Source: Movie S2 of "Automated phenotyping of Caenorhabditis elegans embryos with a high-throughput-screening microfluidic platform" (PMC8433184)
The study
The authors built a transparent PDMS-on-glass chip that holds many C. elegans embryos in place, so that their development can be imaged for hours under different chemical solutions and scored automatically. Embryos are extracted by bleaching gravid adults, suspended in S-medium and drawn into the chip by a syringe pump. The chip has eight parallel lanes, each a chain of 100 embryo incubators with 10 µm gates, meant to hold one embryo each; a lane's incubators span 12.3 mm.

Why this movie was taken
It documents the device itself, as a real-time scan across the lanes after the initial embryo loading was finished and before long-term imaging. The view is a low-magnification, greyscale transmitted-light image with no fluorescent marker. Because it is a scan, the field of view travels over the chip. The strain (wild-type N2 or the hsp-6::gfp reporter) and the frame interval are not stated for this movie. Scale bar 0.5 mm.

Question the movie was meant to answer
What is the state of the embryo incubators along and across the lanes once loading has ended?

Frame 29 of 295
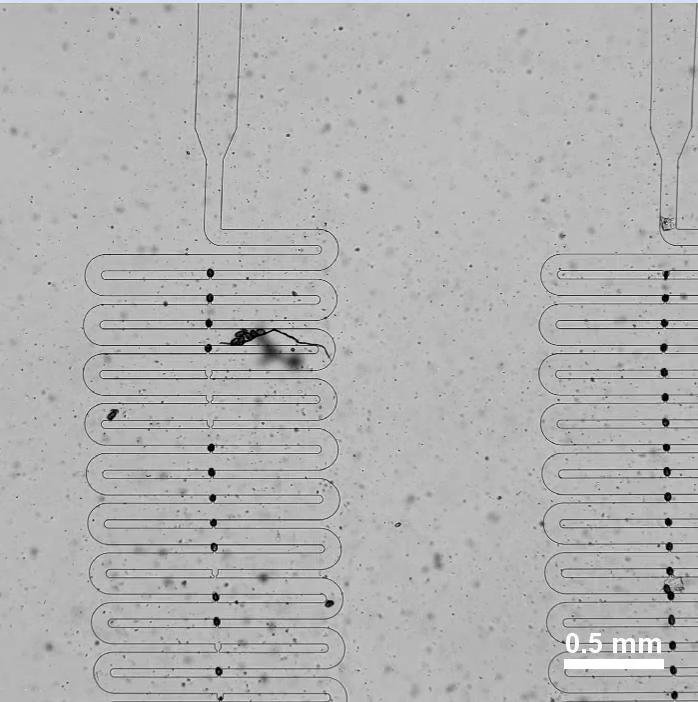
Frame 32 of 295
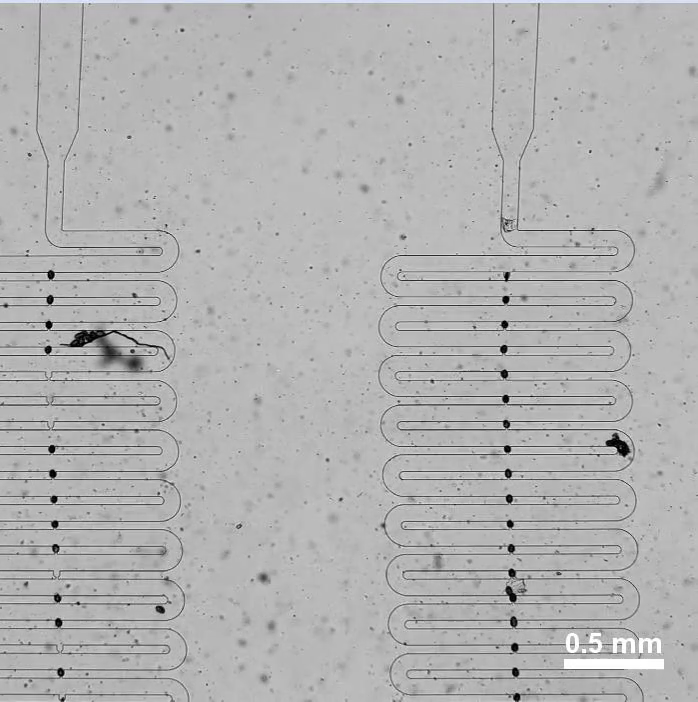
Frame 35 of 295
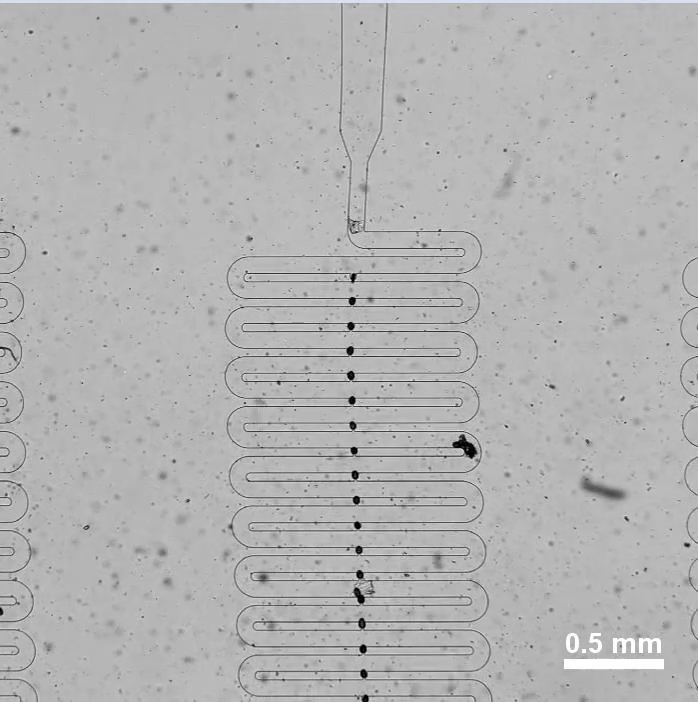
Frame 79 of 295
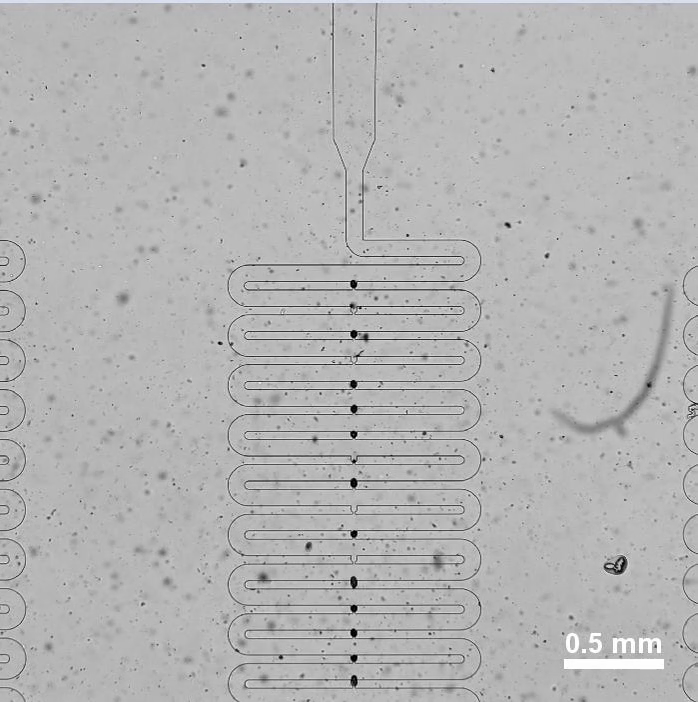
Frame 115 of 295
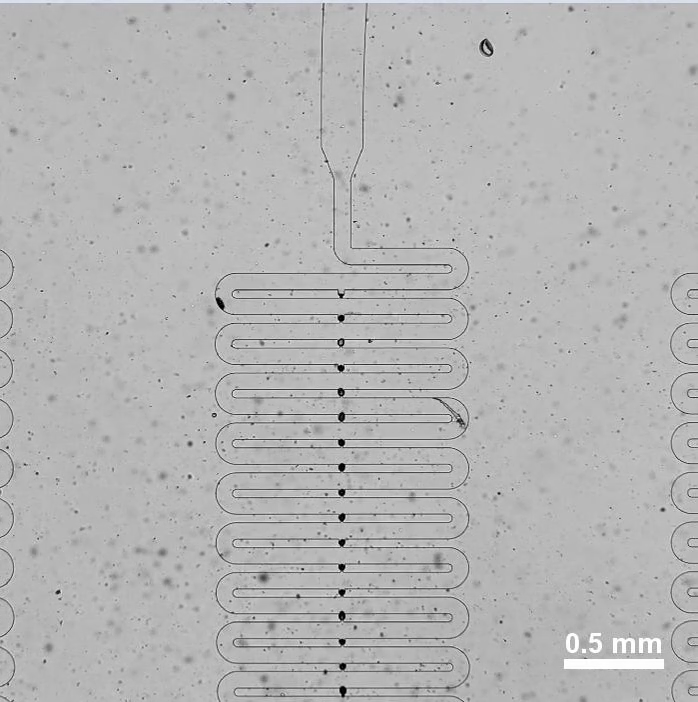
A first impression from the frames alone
Free bodies appear to slow beside open pockets, possibly reporting how much flow leaks through an unplugged gate. Seen: the fifth-lane body travels about 70 µm per frame around the loop of a filled pocket, then under 30 µm per frame after passing the open twelfth. It still appears slow by frames 91-99, when it is well beyond the mouth. In the second lane, a joined pair next to an open pocket moves at little more than half the pace of a single embryo rounding a filled pocket's loop. Inference: an open gate may take a large share of the flow, leaving less to push bodies round the loop. This creates a puzzle: a gate that draws that much flow should capture well, yet this body was missed. Wall drag, different body size or a general fall in flow could also explain the slowing.

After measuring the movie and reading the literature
Loose eggs slow when an empty trap leaks
In a chip that holds worm embryos, one loose body moved at less than half speed beside each of two empty traps it met, most probably because about half the liquid takes a shortcut through an empty trap's gate, as standard trap design predicts, although the liquid itself could not be tracked.

The test that would settle this, fine particles beside open and filled pockets in one lane, could not be run: too few particles move. What follows rests on large bodies, and leakage through the gate is inferred, not seen.

The slowing is real. The fifth-lane body was followed in chip coordinates from frame 63 to 101. Frame spacing is uneven, so speeds are per 'tick', a clock taken from rolling-shutter tilt during stage motion. The body moves at 2.7 px per tick in the loop of empty pocket ten, 5.9 round filled pocket eleven, and 2.1 past empty pocket twelve. Both open gates it met changed its speed as leakage predicts (2 of 2, one body). The first reader noted only the second change; the earlier speeding-up argues against a general fall in flow. In the second lane a joined pair beside open pockets covers 25.1 px while a single embryo beside a filled one covers 40.6 px in the same frames.

Controls come from other lanes. Neither of two bodies crossing past filled pockets slowed, but their speeds scatter, from 5.9 to 8.9 px per tick in one and more widely in the other. One body on the wall beside a filled pocket keeps 0.68-0.80 of a more central body's speed. Three others are stuck. Wall positions were then measured: in its first slow phase the lane-5 body is off-centre but 10-15 µm clear of the wall, as is the pair; in its second it is on the wall and tumbling. Wall drag thus probably contributes to the second slowing and is a poor sole cause of the first.

A resistor estimate from published dimensions, an assumed loop length and a neck about 10 µm long as seen in Movie S3 gives the loop 50-60% of the flow, near the corrected measurements. An even split also explains the missed body: it came slightly on the far side of mid-channel, was drawn toward the mouth and passed. A published model finds such bypass at resistance ratios of 1-3.

Redirection of flow when a trap fills is established; the nearest paper opened is PMC6264106. The source paper simulates lane flow, but the images of Figs S1 and S2 could not be opened; the text and legends read report no body speeds. Neither other movie could test the effect. This is a small, unreplicated example of a known principle.

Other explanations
1. Wall drag alone (0.17). For: slow phases are off-centre, the second on the wall; three bodies beside filled pockets are stuck, and two of these measured lie at a wall. Against: the first slow phase has 10-15 µm clearance, where the calculated profile is still about 0.89-0.95 of centre speed, yet speed is 0.45; a wall-hugger beside a filled pocket keeps 0.68-0.80 (1 body). Not excluded, as depth in the channel is unseen.
2. General change in lane flow (0.05). Against: it would have to rise, then fall, at the two gates. No other mover in lane 5 was tracked, so not directly tested.
3. Uneven frame timing (0.03). Real, and makes single-frame steps misleading, but the tick clock and multi-frame means keep the contrast.
4. Body size or shape. Possible for the lane-2 pair; cannot by itself explain lane 5, where one body is its own control.

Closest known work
Nearest: PMC6264106 (opened, passages). S-shaped loop array: shortcut through trap versus longer loop; filling a trap raises its resistance at once and redirects flow; flow ratios before and after filling are simulated. Same mechanism. Left as new: only a small empirical example, body speed beside open and plugged embryo gates.
PMC4661846 (opened, passages): serpentine trap model crediting Tan and Takeuchi; bypass at resistance ratios 1-3, capture at 3.5 or more; simulated for yeast. Answers the missed-capture puzzle.
PMC4423638 (opened, passages): the parent C. elegans embryo incubator array with simulated flow.
PMC9943735 (opened, passages): spiral embryo traps; objects near the trap-side wall are caught, others bypass.
PMC9416254 (not opened, abstract): least-flow-resistance trapping.

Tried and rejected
Fine tracers: only a few faint movers in static windows. Movie S1: no trackable body. Movie S3: no free body to track, used only for gate length. Single-frame speeds: rejected because intervals vary about fourfold. Stuck bodies (3) are not usable as flow gauges. Fig. S1 image: unavailable. My earlier statement that every slow body hugged a wall was wrong: re-measured, the first lane-5 slow phase and the lane-2 pair are off-centre but clear of it. A search for body speed as a trap-occupancy read-out gave no direct match.

